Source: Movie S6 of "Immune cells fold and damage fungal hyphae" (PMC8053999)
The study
The authors use live imaging of macrophages mixed with the fungus Candida albicans to study how these immune cells deal with fungal filaments, which are hard to take up because of their length, and test which receptors and cytoskeletal components are involved.

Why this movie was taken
It follows mouse bone marrow-derived macrophages (BMDMs) given filaments of the C. albicans tup1Δ mutant, which lacks a repressor of hyphal development and constitutively forms long, non-aggregating pseudohyphal filaments, some over 100 µm. The filaments were fixed (thimerosal) beforehand, so they are dead and cannot grow. Single greyscale panel that looks like transmitted light, with no fluorescent marker, label, clock or scale bar visible in the frames seen. The file has 80 frames and represents about 93 min of real time, so roughly 1.2 min per frame if evenly spaced; the exact interval is not stated for this movie. Spatial scale is not given.

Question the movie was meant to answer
How does a macrophage interact with a long, non-growing filament over time, and what happens to the filament's position and shape?

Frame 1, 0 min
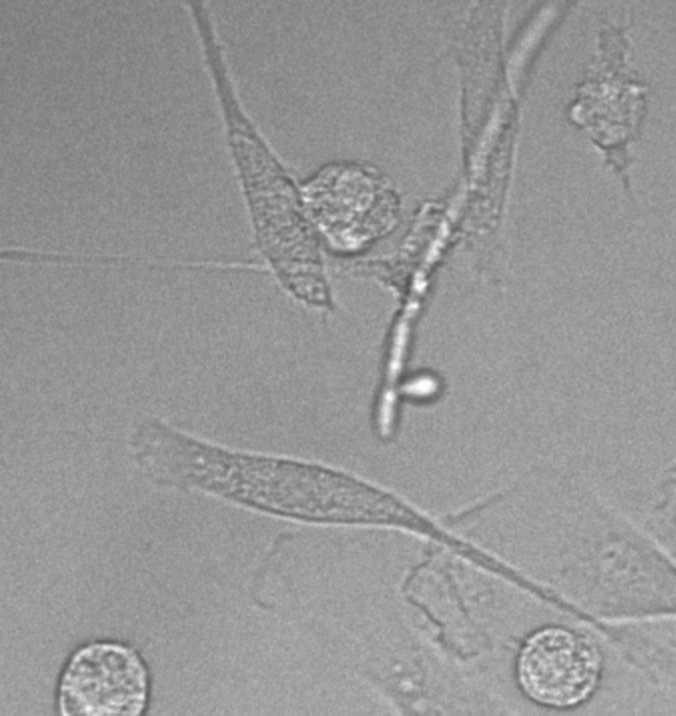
Macrophages here confront a target longer than themselves: a dead pseudohyphal filament of *Candida*, a chain of elongated cells inside a stiff wall of glucan, chitin and mannoprotein. In other work, macrophages recognise such walls through receptors including Dectin-1 and the β2 integrin CR3, which trigger actin assembly and draw membrane around the particle, while actomyosin can supply pulling force. A long filament can stall this process, leaving the cell with an open phagocytic cup. Because fixation has abolished growth, any directed shift or bend in the filament should come from macrophage force, once passive drift is excluded.

At the start the filament is nearly straight, with only a gentle curve, and no sharp fold is visible. One spread, elongated macrophage lies along its upper stretch, and a small ruffled cell margin touches it midway, so contact has already begun. Transmitted light cannot show whether membrane encloses the filament there or merely lies against it. The lower end, with its short side branch, probably a daughter cell, remains free. The neighbouring macrophages range from spindle-shaped, with long thin processes, to rounded and apparently weakly spread. The large spindle cell below the free tip has not touched it.

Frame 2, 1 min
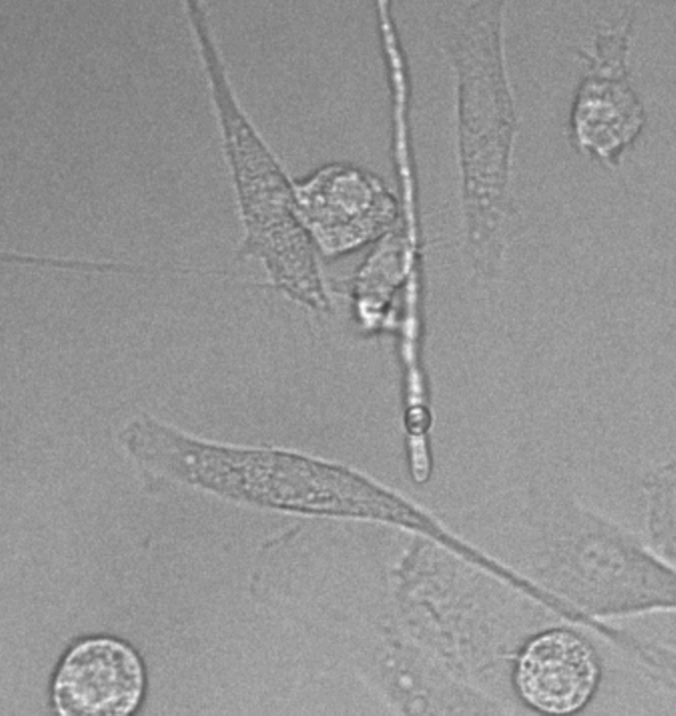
The filament swings about the small macrophage's contact site, suggesting that the cell holds it there while the rest stays loose. Its upper stretch sweeps off the elongated macrophage, which keeps its place, and its lower end moves the opposite way and further down. The filament also rolls: the side branch that stuck out sideways now appears end-on as a ring over the shaft. Such a large, rigid swing within about a minute is probably mostly settling or fluid drift around a tether, since the previously blurred upper part is now in focus. Pulling by the cell may contribute, but this step does not show it.

The earlier note probably overread the elongated macrophage as a partner; the filament likely just passed above it. The small macrophage has drawn into a compact body against the shaft, with a bright, raised projection reaching it lower down. This may be an actin-driven ruffle making a second contact, though a fungal side branch is possible. The neighbouring rounded macrophage has become angular and now lies close to the filament.

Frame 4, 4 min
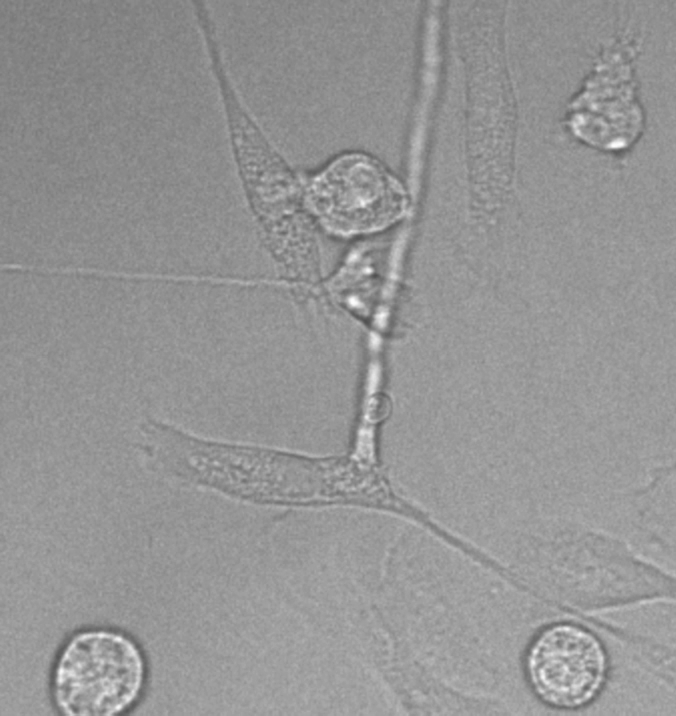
The spindle-shaped macrophage has captured the filament's free end and begun a phagocytic cup. The tip swings onto its margin by about 2 min, so drift or rotation probably made the first contact. By 4 min the cell edge rises around the tip in a short collar, and granular cytoplasm fills what had been a narrowing part of the cell. Receptor-triggered actin assembly probably drives this collar, since a pole offers an end that membrane can close over, unlike the filament's side. No bend or clear inward pull is visible yet; the upper filament swings the other way and blurs, so it is tilting out of focus.

The rounded macrophage now points a margin at the shaft. The small one spreads into a triangle with fine processes crossing it. Its bright projection changed shape and is no longer separate, favouring a ruffle over a fungal branch. A gap beside this cell at 2 min weakens my earlier idea of a firm tether.

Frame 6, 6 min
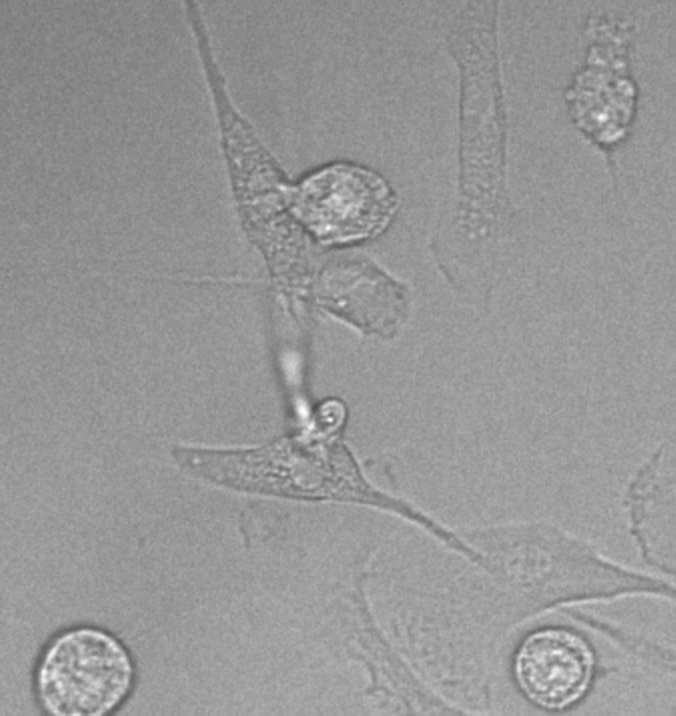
The spindle macrophage now holds the filament by its captured end, and the rest pivots about that hold. The shaft tilts from one side to the other and blurs out of focus beyond the first short stretch, so it is probably standing up steeply from the cell. The side branch, clear of the collar at 4 min, sits almost on the cell margin by 6 min. The tip may be sinking deeper into the cup, but tilting also foreshortens the shaft, so uptake depth cannot be read from this. The cell shortens and peaks beneath the filament, with its broad end tapering, which suggests that actin and membrane are being redirected to the cup.

The small and rounded macrophages stay put as the shaft swings away, so neither held it firmly, and the tether proposed at 1 min now looks wrong. The small cell flattens into a thin lamella, and the rounded one loses its pointed margin, consistent with lost contact.

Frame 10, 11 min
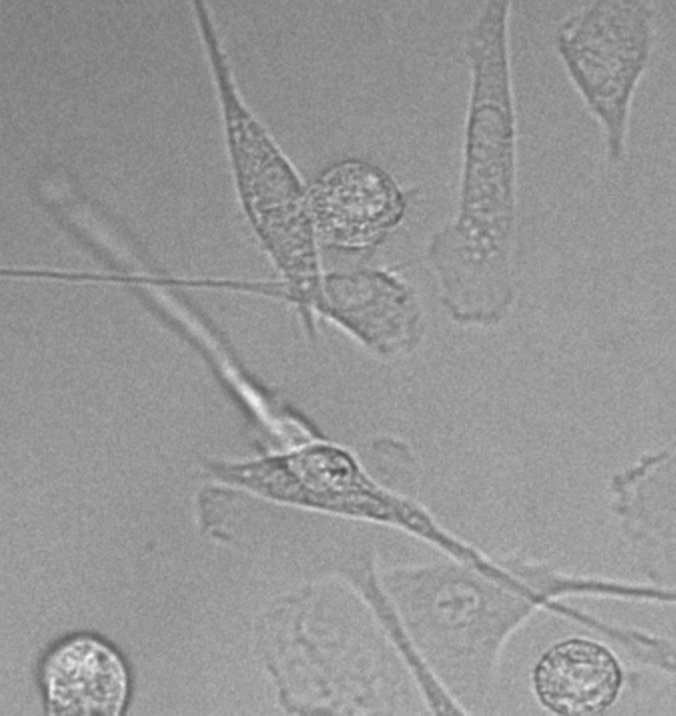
The spindle macrophage is advancing its phagocytic cup along the filament, and the side branch gives a landmark for that progress. The branch stands at the cell margin at 6 min. By 7 min a curved membrane edge has risen around its base, by 8 min it lies within the cell outline, and by 11 min it no longer projects. The oval with dark material that appears just inside the margin is most simply the enclosed branch, because it lies where the branch went in. A ringed outline further into the tail may be the filament's first-captured tip.

Raised membrane flanks the shaft at 9–11 min, suggesting a sleeve built by actin-driven protrusion. The filament leans steadily away from the upper macrophages and more of it becomes visible, so it is probably tilting down, though refocusing contributes. Cup traction could turn it like a lever, but no clear bend is evident.

A thin lamella edge creeps forward below the captor's front. A similar faint edge lay below the cell before capture, so it probably belongs to a flat neighbouring macrophage passing underneath and says nothing about the captor's anchorage. The upper blebby macrophage also smooths and spreads, without touching the filament.

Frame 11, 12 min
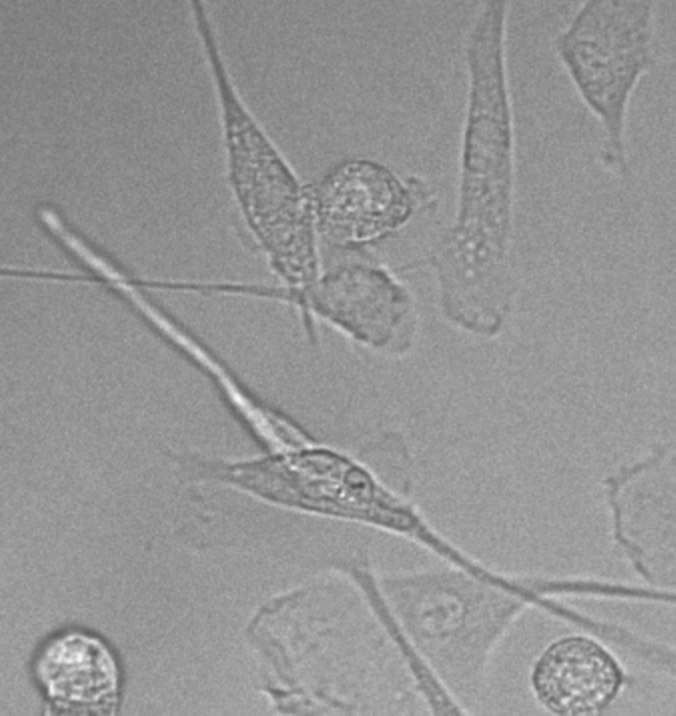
The spindle macrophage's phagocytic cup now fits the filament more closely. The membrane flap that stood off one side of the shaft at 11 min has become a smooth, tapered web meeting the shaft further from the cell body, and the small flap opposite is no longer visible. Actin-driven extension with receptors binding successive stretches of wall would probably produce this zippering.

The filament continues to tilt down, bringing its far end into focus. Traction at the cup could lever it over, but settling would look similar. The exposed shaft meets the engulfed part at a shallow angle, about 150°, which may be its original curve seen from a new side, so it is not yet evidence of bending.

Inside the cell, the engulfed side branch resolves as a round, dark-centred body and moves toward the tail, away from the cup. The filament's tip lies beyond it at about the branch-to-tip distance seen before capture, so the fungus itself, rather than a nucleus or vacuole, is being carried deeper. The captor is therefore drawing the filament in as well as spreading membrane over it.

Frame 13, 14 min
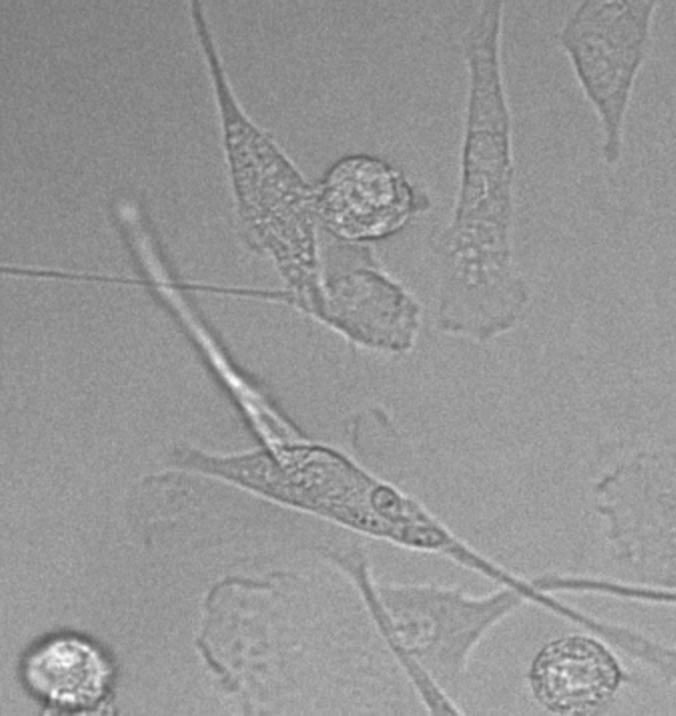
The spindle macrophage keeps its cup on the filament, and the membrane sleeve around the shaft is now easier to recognise. At 13 min its raised flanks end in an irregular rim well above the cell body, with bare shaft emerging beyond. At 14 min a tapered web still reaches about that level.

The cell is also pulling the fungus inward. The engulfed side branch moves further toward the tail, lengthening the filament between branch and cup by about a quarter since 12 min, while the exposed part loses a similar length. Tilting alone would shorten the exposed part without moving the branch, so this favours real traction, probably by actin and myosin at the cup.

The filament swings slightly toward upright by 14 min and its far end blurs again, so it is probably tilting up. That reversal argues against simple settling; a flexible hold pushed by cell movement or fluid would fit. The angle at the rim at 13 min softens as the filament tilts, so it does not establish bending. The flat neighbour's thin lamella continues to edge forward beneath the captor's front.

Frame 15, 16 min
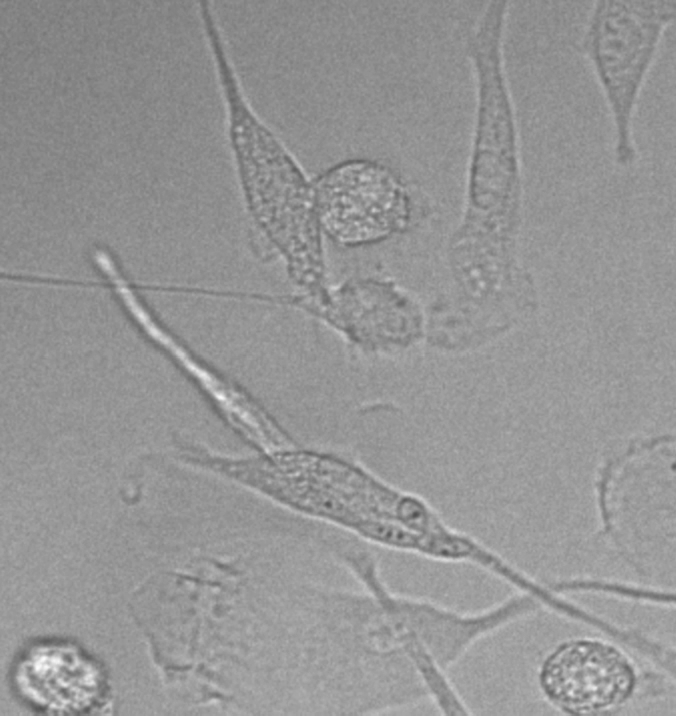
The spindle macrophage appears to be extending its cup while drawing the filament inward. Its sleeve swells into a loose, irregular pouch around the shaft at 15 min, then becomes a closer, tapered sheath by 16 min, with its rim reaching further along the fungus. Actin-driven protrusion followed by receptor-dependent tightening would explain this sequence.

The filament leans over and its far end sharpens, yet the exposed length shrinks by about a tenth. Over the same two minutes the engulfed side branch slides further toward the tail, and the fungus between branch and cup lengthens by about the same amount. What leaves the outside thus appears inside, as expected if a rod of fixed length is being pulled in. Actomyosin is the likely source of the force, but nothing here reports it. The shaft shows only a gentle curve, which may be its original shape.

The broad macrophage below advances a wrinkled, ruffling lamella without contacting the filament, so such protrusion also occurs away from the target.

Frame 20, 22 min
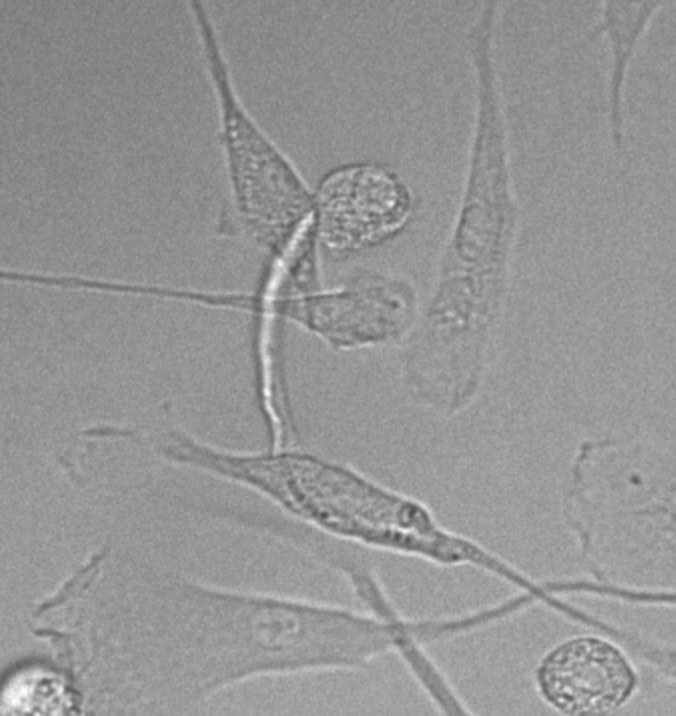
The spindle macrophage keeps its grip on the captured end while the exposed filament pivots around the cup. The swing is slow from 18 to 21 min, then within about a minute the shaft sweeps further and its free end overlies the junction between the upper elongated and rounded macrophages. Either cell may have caught it, but no collar is visible there, so overlap at another height is possible.

The engulfed part does not turn with it. The side branch holds its position near the tail, so the angle between engulfed and exposed filament closes from about 150° to about 140° by 21 min and then to roughly 105° by 22 min. That is more than rolling of the gently curved filament should give, so the filament is beginning to bend at the cup. The shaft is also more strongly arched outside, which a pull at the far end or a change of viewing angle could produce.

The sleeve narrows from a broad web to a thin layer along one side, consistent with membrane tightening on the wall. The lengths inside and outside the cup stay roughly steady after 18 min, so inward traction has paused.

The broad macrophage below keeps advancing its ruffled lamella, away from the filament, so that is ordinary migration.

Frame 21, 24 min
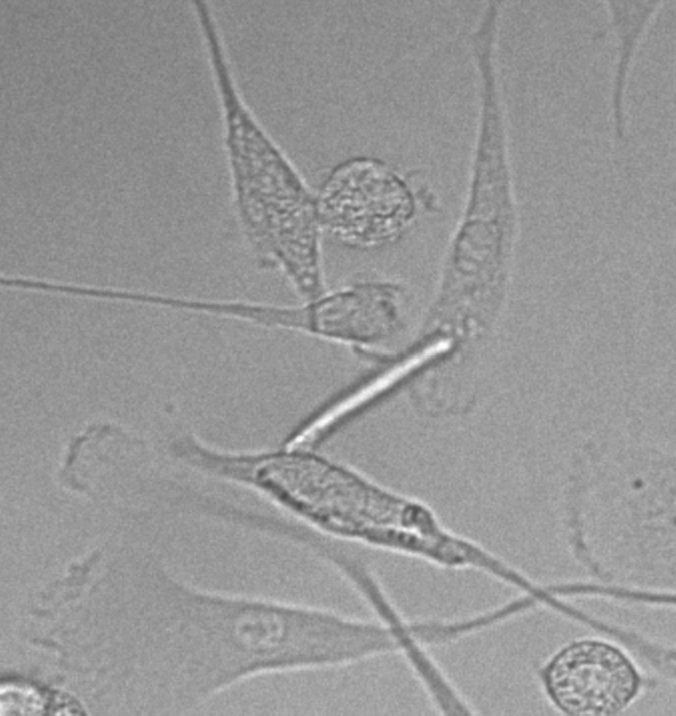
The spindle macrophage folds the filament sharply where it enters the cell. The exposed arm swings right over while the engulfed arm stays where it was, so the angle between them closes from about 105° to about 50° in little more than a minute. A straight or gently curved rod could not do this without bending or breaking at the cup. The dark edge opposite the cup becomes clearer and longer; it runs from near the side branch to a new rounded apex just inside the front, and probably outlines the engulfed fungus. Force from actin and myosin around the cup is a likely cause, but the movie does not report it.

The free end leaves the junction between the upper elongated and rounded macrophages and now lies over the lower end of the large elongated cell beside them, so neither upper cell had secured it. The arch in the exposed shaft also disappears, so that outer curve was elastic or a matter of viewing angle, unlike the fold at the cup.

The exposed shaft looks roughly a quarter shorter, but the branch has not moved deeper, so tilt probably explains most of this. The small macrophage puts a thin process up to the shaft, without a visible collar.

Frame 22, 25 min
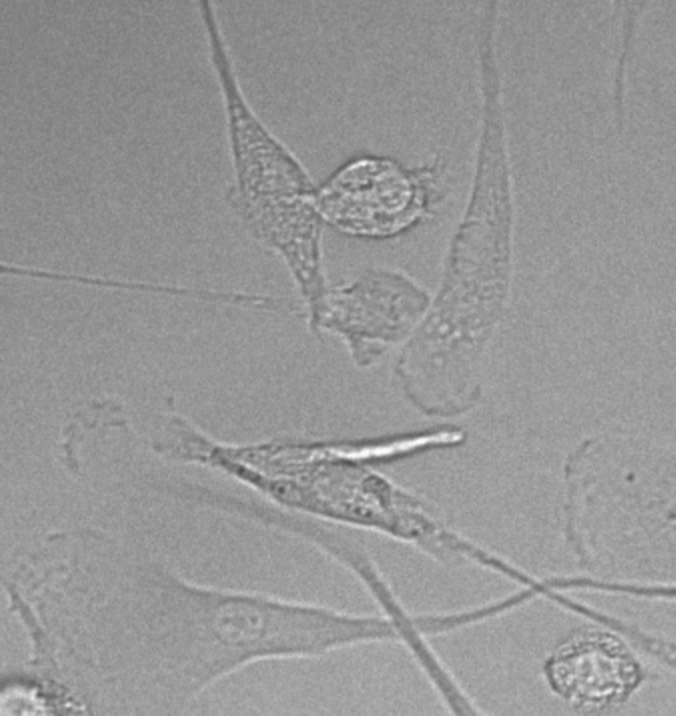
The spindle macrophage brings the exposed filament down almost alongside its own body, closing the fold at the cup. The angle between the two arms narrows from about 50° to about 15° within about a minute. The free end leaves the large elongated cell, which keeps its rounded margin, and the small macrophage's process loses the shaft, so neither held it. Meanwhile the captor's margin extends along the filament toward its front, and granular cytoplasm now flanks or covers the lower shaft. About three-quarters of the earlier exposed length remains bare.

The shaft's dark edge continues into this cytoplasm and meets the dark line on the cell's opposite side in a narrow V. The apex, the side branch and a row of dark dots along that line all move toward the cell's front together, keeping nearly the same spacing. That is how one stiff engulfed arm would move, so the line is fungus rather than merely cell edge. The cell is therefore pushing the engulfed arm forward while the outer arm swings down. Actomyosin pulling around the cup could drive both movements. Whether the wall bends or cracks at the apex cannot be seen.

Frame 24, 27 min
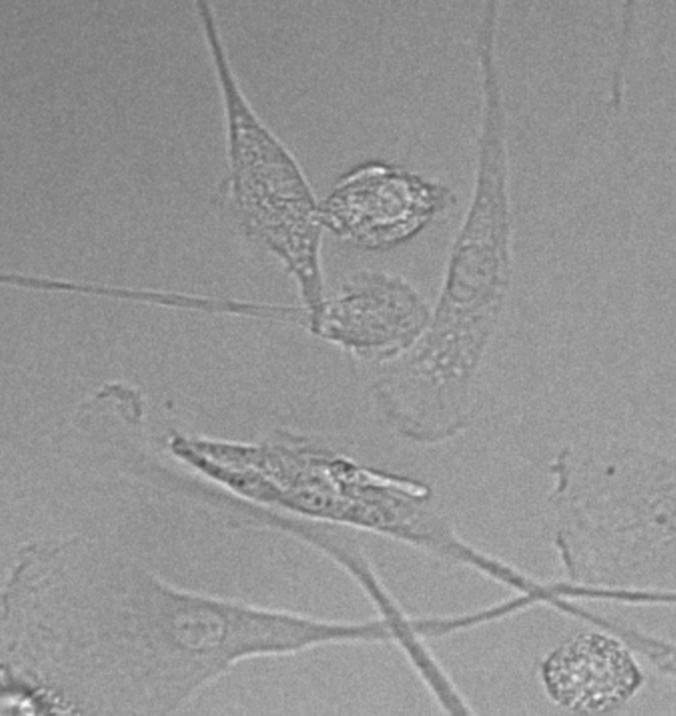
The spindle macrophage is swinging the filament's exposed arm down onto its own body and completing the V-shaped fold. The free tip crosses from pointing away from the cell to lying over the side nearest the tail, so the two arms now run almost parallel. By 26 min the V's apex has pushed further into the cell's front, which sharpens to a dark point as its thin lamella draws back; the engulfed arm and side branch slide forward with it. The arm between apex and free tip keeps nearly the same length, as expected for a stiff rod hinged at that point. Contractile actomyosin around the cup could supply the closing force.

Bare shaft continues to shorten, by about two-fifths. With the whole arm's length steady, advancing membrane and cytoplasm explain this better than tilt. A dark, curled structure now sits where the bare shaft begins. It is most likely the engulfed side branch, which the outer arm now crosses, although a cup rim could lie at the same place.

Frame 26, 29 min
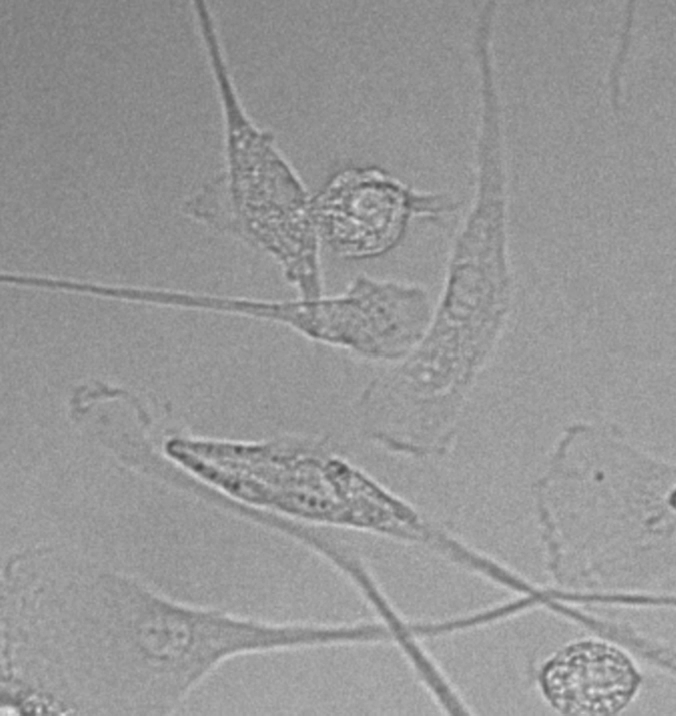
The spindle macrophage brings the last exposed stretch of filament down against its body, and has probably wrapped most of it. At 27 min a bright bare shaft stands clear beyond the dark curled side branch. By 28 min little more than its tip remains distinct, and by 29 min it is a dark-edged arm within a smooth cell outline, ending at the base of the tail. The distance from apex to tip barely changes, so this is rotation and covering rather than reeling in. Settling into the focal plane could also remove the bright contrast, so closure of the cup is not established.

The apex and the arm leading from it hardly move while the outer part swings tailward. That suggests a second, gentler bend where the arm passes over the engulfed branch, perhaps at a junction between fungal cells, driven by actomyosin contraction around the cup.

The thin lamella ahead of the captor, which ruffles forward slightly, continues into a tail passing alongside the cell, so it belongs to the flat neighbouring macrophage crossing beneath.

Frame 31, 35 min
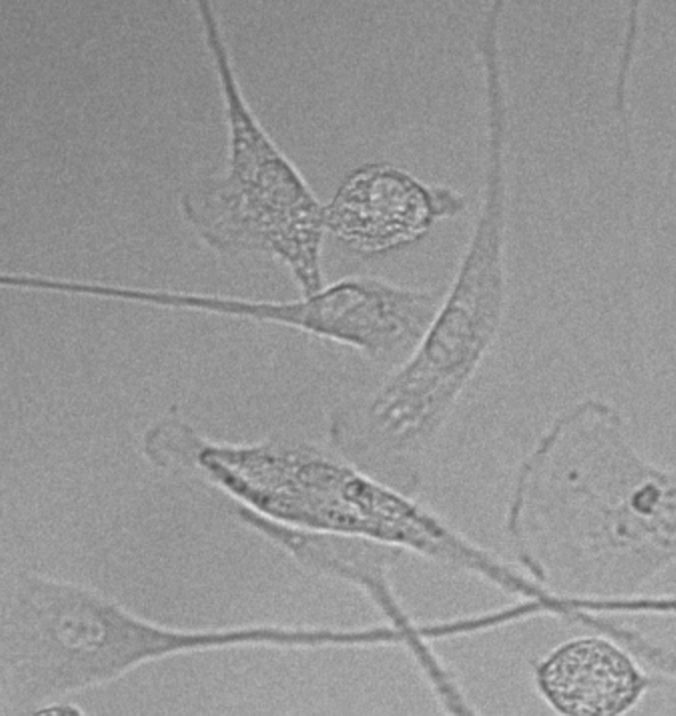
The spindle macrophage holds its folded filament without clearly closing it further. The V's dark apex and both arms persist at a similar angle as the apex and side branch shift tailward together by two to three filament widths, so the load is moving with the cell. Outer granular cytoplasm now grades more smoothly into the tail and the filament's far tip is hard to distinguish, which fits continued membrane covering, though sealing cannot be seen. The dark curled branch stays beside the outer arm. A rounded outline emerging next to it is probably the captor's nucleus.

The neighbouring macrophage's front lamella thins by 32 min, then withdraws within about a minute along that cell's process, which re-spreads as a web beneath the captor. Actomyosin retraction followed by new actin protrusion probably drives this. The small, fresh lamella at the apex by 34 min may be the captor's own, perhaps renewing its front.

